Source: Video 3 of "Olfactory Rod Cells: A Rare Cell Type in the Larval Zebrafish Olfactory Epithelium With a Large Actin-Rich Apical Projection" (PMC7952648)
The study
The authors use phalloidin staining, transgenic lines, electron microscopy and live imaging to characterise olfactory rod cells in the zebrafish olfactory epithelium. Each of these cells bears one actin-rich, rod-like projection (the "olfactory rod") at its apical surface.

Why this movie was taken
To view the rods in a living animal at high frame rate. It shows one olfactory pit of a live, anaesthetised 5 dpf Tg(sox10:Lifeact-mRFPruby) larva mounted in agarose, by light-sheet microscopy. Magenta is Lifeact-mRFPruby, an F-actin reporter driven by the sox10 promoter; it labels olfactory rods here, but the line also labels other cells, including some microvillous sensory neurons, so not every magenta object need be a rod. Grayscale is brightfield, in which tissue and olfactory cilia can be seen. Single panel; anterior top left, lateral top right. Captured at 50.04 frames per second, played at 7; no clock is printed. Scale bar 20 µm.

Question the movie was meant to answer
How do the labelled olfactory rods behave over time in the living larva, if they change at all?

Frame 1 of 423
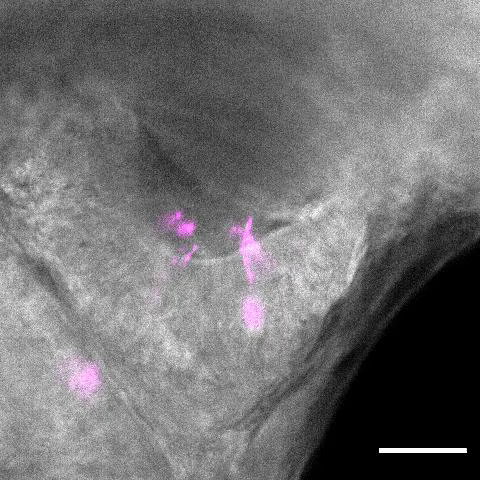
The olfactory pit is a cup of sensory epithelium open to the surrounding water. Odorants reach ciliated and microvillous receptor neurons at its surface, while in zebrafish larvae motile cilia on multiciliated cells, mostly around the rim, beat at tens of hertz and drive water through the pit. Olfactory rod cells sit among them, each raising one actin-rich projection into the lumen. An actin bundle could be a stiff, static post, bend passively in the flow, or move with its cell, and about 8.5 s at 50 frames per second should help separate these.

Here the epithelium curves beneath the lumen, its apical surface a thin bright line. Near the middle of the floor, Lifeact marks a tapered projection reaching about 5 µm into the lumen, probably a rod. It continues into a broader apical region and a thin stalk pointing to an oval labelled body some 15 µm deeper, plausibly the same cell's soma, although overlapping cells could look alike. Toward the opposite wall, short slender elements may be more rods; the rounder patches could be rods seen obliquely or apices of microvillous neurons. The labelled cell deeper, apparently outside the epithelium, is unidentified. One frame cannot reveal motion, and individual cilia are not resolved.

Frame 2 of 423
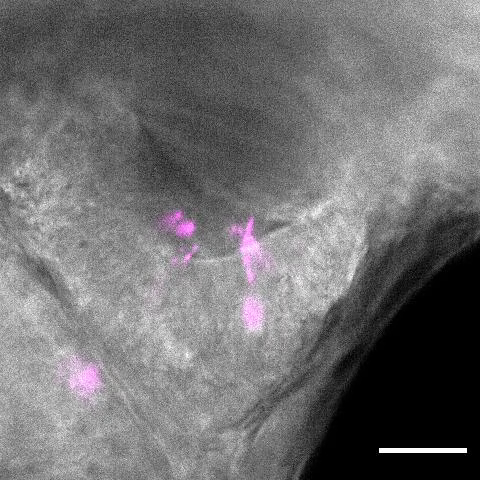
The rod on the pit floor has begun to move while its cell stays still. Over 20 ms its outer shaft shifts about 0.3 µm away from the labelled cluster on the opposite wall, whereas its broad apical base, stalk and the oval body below stay within about 0.1 µm. The shift is shared along most of the shaft, which makes random flicker an unlikely explanation, although one small step needs repeating. A moving shaft on a still base means the rod tilts or flexes by itself, and is not carried by its cell or by drift of the larva.

The brightfield signal also changes strongly along the lumen surface just lateral to the rod, about twice as much as over the opposite wall or the deeper tissue. Beating motile cilia would do this, since they sweep through the light between frames, though single cilia are not resolved. Actin assembly is unlikely to shift a shaft this far in 20 ms, so passive deflection by cilia or their flow is the likelier cause. Two frames cannot define a rhythm. The slender elements and rounded patches opposite show no clear displacement.

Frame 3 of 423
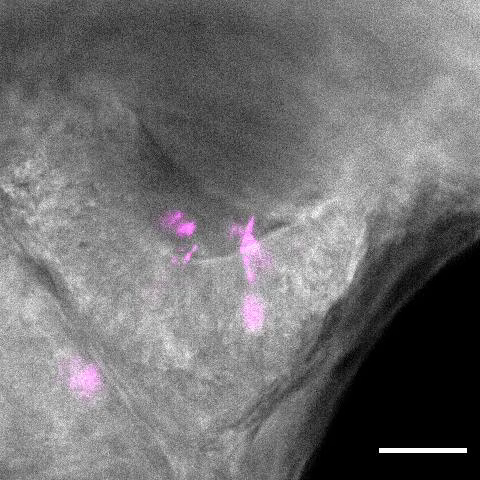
The rod on the pit floor stays deflected, its tip a further 0.1–0.2 µm from the labelled cluster on the opposite wall, while its broad base and the oval body below hold still. The outer shaft has now moved the same way in two successive steps, about 0.35–0.4 µm in all, several times the wander of its own base and soma. This supports real movement of the rod and weakens flicker as the explanation.

The tip has not yet swung back, but that does not argue against a ciliary drive. A stroke lasting about 60 ms would still be incomplete after these 40 ms, and a slower sway in the net flow remains possible too. The brightfield signal along the lumen surface lateral to the rod keeps changing more than elsewhere, as expected if motile cilia are beating there. The slender elements opposite keep their angle and place, and the rounded patches do not move, so neither the larva nor the epithelium is carrying everything along. The faint patch beside the rod varies in outline, which at this speed more likely reflects noise or slight focus change than actin turnover.

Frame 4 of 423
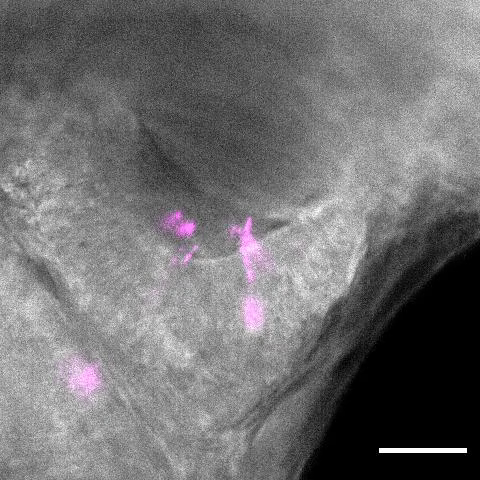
The rod on the pit floor now swings back, its outer shaft moving about 0.5–0.6 µm toward the labelled cluster on the opposite wall in 20 ms. This exceeds the earlier offsets and completes an out-and-back movement within three frame steps, about 60 ms. The whole outer shaft moves together, while the broad apical base shifts little and the stalk and oval body below hold still. The rod is therefore pivoting or flexing just above its base, without its cell moving.

At roughly 25–30 µm/s, this is far too fast for actin assembly, so an existing actin bundle is probably being pushed, either by ciliary flow or by direct contact with beating cilia. The brightfield flicker just lateral to the rod, probably motile cilia, places a candidate drive close by. Nothing here excludes an active drive within the cell. The reversal rules against a simply still rod, but one swing sampled every 20 ms cannot give a frequency. The slender elements and patches opposite stay put, arguing against drift of the larva; if some are rods, they are not visibly sharing this movement.

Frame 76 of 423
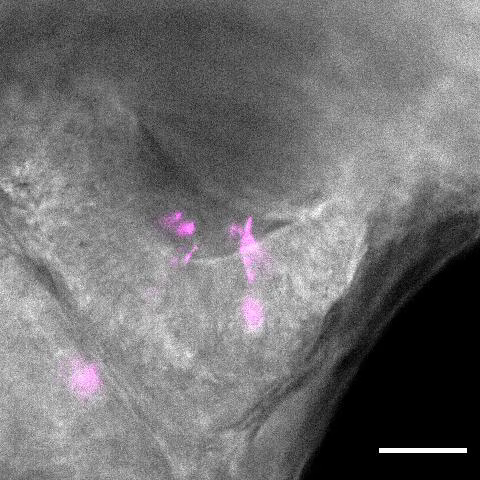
The olfactory rod is oscillating. Across this 1.44 s its outer shaft swings to and fro about once every three frames, at an apparent 16–17 Hz. The regular part is about 0.2 µm from side to side, and the full spread about 0.4 µm. The last 60 ms show one such swing of about 0.3–0.4 µm. The broad apical base, stalk and oval body share none of this rhythm, so the cell is not being shaken. Sampling at 50 frames per second cannot separate a true 16–17 Hz beat from one near 33 Hz.

The brightfield signal along the lumen surface lateral to the rod flickers in nearly the same frequency range, 16–17 Hz, while the opposite wall does not. This is most likely a patch of beating motile cilia beside the rod, although single cilia are not resolved. Their matching rhythm makes ciliary flow or contact the leading explanation, without proving it. The rod keeps its length of about 5 µm, its mean angle and its Lifeact signal, as expected of an existing actin bundle that is pushed and springs back, and not of one being remodelled. The slender elements opposite keep their angle.

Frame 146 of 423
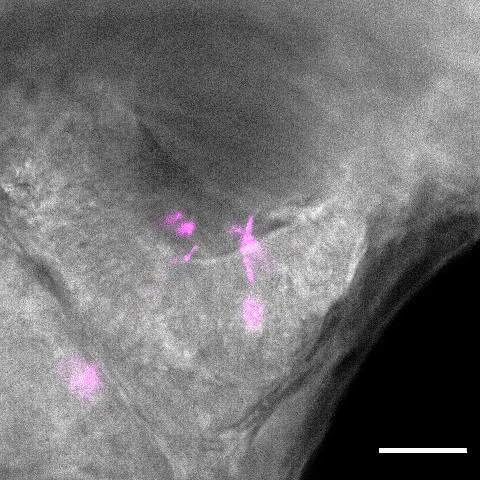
The rod on the pit floor keeps moving about the same mean position over another 1.4 s, but its rhythm is weaker. A component near 17 Hz is still detectable, now about 0.16 µm from side to side and only marginally above noise, with a total spread of about 0.3 µm. The brightfield flicker lateral to the rod continues near 17 Hz, so the neighbouring cilia have not stopped. The rod may be coupled less steadily to them here, or may move partly in depth, out of this view.

The projection is still about 5 µm long and tapered on the same broad apical base, with its stalk and the oval body below in place. Actin turnover at a balanced rate could go on unseen, but there is no net growth, shortening or lasting bend. This fits a stable bundle anchored in its cell and jostled about one mean angle.

The faint labelled patch beside the shaft looks like a short sideways streak now, but its outline varies as much over tens of milliseconds and does not follow the rod's rhythm. A weak, noisy signal from a fixed structure explains it best so far. The slender elements opposite hold their angle.

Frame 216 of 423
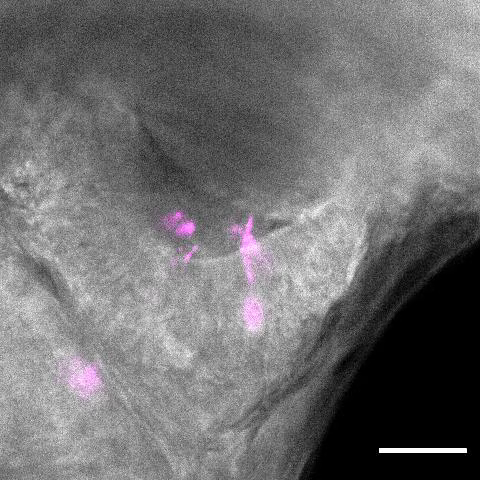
The olfactory rod is again oscillating clearly midway through the recording. Over these 1.4 s its outer shaft swings at an apparent 17 Hz, with a regular part of about 0.14 µm and occasional single-frame tip steps of 0.4 µm or more. The last 60 ms contain a tip excursion of about 0.3 µm and its return. The brightfield flicker along the lumen just lateral to the rod peaks at the same 17 Hz, so rod and neighbouring cilia, if that is what flickers, keep matching rates.

The cell itself holds the same form. Its projection still reaches about 5 µm into the lumen from the same broad apical base, and neither the base, the stalk nor the oval body shares the rhythm. The shaft stays narrow to its tip, so each swing is small relative to its length. An anchored actin bundle with enough stiffness to return to one mean angle fits best. Matching rates favour cilia as the drive but could not exclude an active process at the same rate. The labelled patch beside the shaft shows no lasting change in outline, and the slender elements opposite keep their angle.

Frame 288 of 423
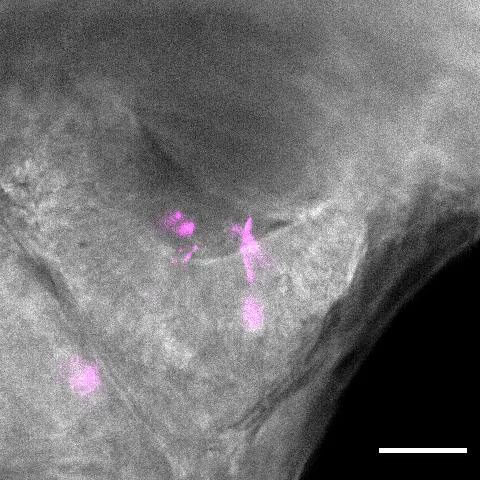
The olfactory rod keeps oscillating through another 1.44 s, at an apparent 17.4–17.6 Hz, with a regular part of about 0.13 µm and a total spread of about 0.3 µm. The rate is slightly higher than in the previous stretches, close to what such short windows can separate, so a real change is only possible. A drifting rate would suit a living drive such as ciliary beating better than a fixed vibration of the microscope, which should also have moved the soma and the slender elements opposite. Neither shares the rhythm.

The last step, about 0.3 µm toward the cluster on the opposite wall in 20 ms, is one ordinary swing and not a new resting angle. About 5.7 s of recording have produced no net growth, shortening or lasting bend: the rod is still about 5 µm long and tapered on its broad apical base, and the stalk and oval body below have not moved. The brightfield flicker lateral to the rod persists near 17 Hz. Passive deflection of an anchored, elastic bundle by ciliary flow or contact remains the better reading. A second projection at the labelled patch beside the shaft remains unproven.

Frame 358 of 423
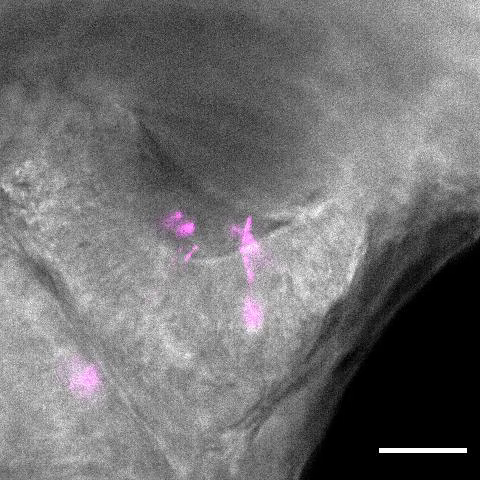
The olfactory rod swings more strongly in this 1.4 s, its regular part rising to about 0.2 µm from side to side at an apparent 17.5 Hz. The last 60 ms show the pattern: the shaft moves about 0.3 µm away from the cluster on the opposite wall, then returns. The brightfield flicker lateral to the rod persists, at about 16–17 Hz, but does not grow with the rod. The rod may therefore be responding to how nearby cilia are phased or how closely they pass, and not simply to how hard they beat; this is a guess.

After about 7.1 s the projection still rises about 5 µm from the same broad apical base around one mean angle, while the stalk and oval body below stay in place. This is what a stable actin bundle held elastically near its base should do under repeated pushing.

The faint Lifeact patch beside the shaft keeps reappearing at the same spot, which makes noise alone an unlikely explanation. It is probably a real structure, perhaps a neighbouring cell's apex or a second projection partly out of focus. The clearest slender element opposite keeps its angle, so the epithelium is not drifting.

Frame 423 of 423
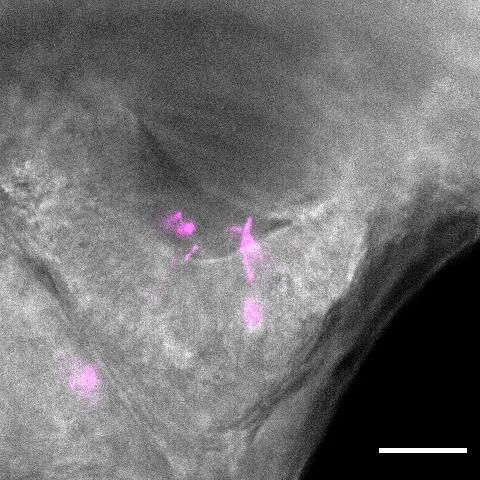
The olfactory rod cell ends the recording in the state it began: after about 8.4 s its projection is still roughly 5 µm long and tapered on the same broad apical base, and the stalk and oval body below hold still. The rod has not stopped moving. In this last 1.3 s the rhythm near 17 Hz is weak and only marginally above noise, yet the interval includes one of the largest swings of the movie, about 0.5–0.6 µm toward the cluster on the opposite wall within 20 ms at about 7.7 s. The final 60 ms happen to be quiet, with the tip within about 0.2 µm.

Large single swings and a variable rhythm, with no lasting bend or growth, best fit a persistent actin bundle flexing just above its base and recovering elastically. The brightfield flicker of probable cilia continues beside the rod, so ciliary flow or contact is the probable drive, but active force from the cell is not excluded.

The faint Lifeact patch beside the shaft is still in the same place, which supports a real but unidentified structure. The slender element opposite keeps its angle.

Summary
The olfactory pit is a cup of sensory epithelium whose olfactory rod cells each raise an actin-rich projection into the lumen. In other work, multiciliated cells at the larval rim beat in local patches of similar frequency, with examples near 25 Hz [PMC9940908], while the sensory neurons' own cilia are immotile [PMC10810531]. Here one probable rod, about 5 µm long, rises from a broad labelled apex above a stalk and an oval body, plausibly its soma.

The rod oscillates throughout the 8.4 s. Its outer shaft swings at an apparent 17 Hz, about once every three frames, by some 0.15–0.2 µm from side to side, with occasional swings of 0.5–0.6 µm in 20 ms (frames 3 to 4 and 384 to 385). The motion fades to nothing over the lowest part of the shaft; the broad base, stalk and soma do not share it. Along the lumen surface lateral to the rod, over roughly 15–20 µm, the brightfield signal flickers at about 15–17 Hz, probably from beating motile cilia. Nearest the rod, it shares the rod's 17 Hz peak. The rod shows no net growth, shortening or lasting bend. A persistent, elastic actin bundle pushed by neighbouring cilia or their flow fits best.

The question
The movie answers this for the clearest labelled rod: it oscillates rapidly on a still base, around one mean angle and at constant length. Frames 1 to 4 show an out-and-back swing; the rhythm is clear in most stretches, weaker around frames 77–146 and 359–423. It is absent from the soma, stalk and slender element opposite, so it is neither drift nor vibration of the larva. At 50 frames per second a true rate near 33 Hz would look the same as 17 Hz. The movie does not prove the cause. Part of the rod's motion is in step with the brightfield flicker, more than expected by chance, but the agreement is partial and the phase varies, and an active process in the rod cell is not excluded. In the study's confocal movie of another larva (Supplementary Movie 2), a longer rod also moves most at its tip and little at its base, so such movement is not peculiar to this cell.

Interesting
The rod's rate matches the brightfield flicker nearest to it (about 17 Hz) better than the flicker further lateral (about 16 Hz). It may report the beat of its closest ciliary patch. I am fairly sure of the match, less of the cause. Imaging at 200 frames per second or more would settle the true rate; immotile-cilia mutants would test whether cilia drive it.

The swing is nearly as large midway up the shaft as at the tip, and in phase, so most bending seems to occur just above the base. I am moderately sure, as the shaft is short. A compliant base could let a stiff rod act as a lever that senses flow, which is a guess; calcium imaging of the rod cell during imposed flow would test it.

The slender element opposite shows no rhythm while the floor rod swings. It may be stiffer, out of reach of the cilia, or not a rod. The brightfield there shows no ciliary flicker, which favours shelter. Identification by phalloidin and electron microscopy of the same pit would help.

The faint Lifeact patch beside the shaft stays in one place without the rod's rhythm, and its changes of outline are small and mostly noise. It is probably a real structure, perhaps a neighbouring apex; its identity is a guess. Fast volumetric imaging with sparse labelling would resolve it.

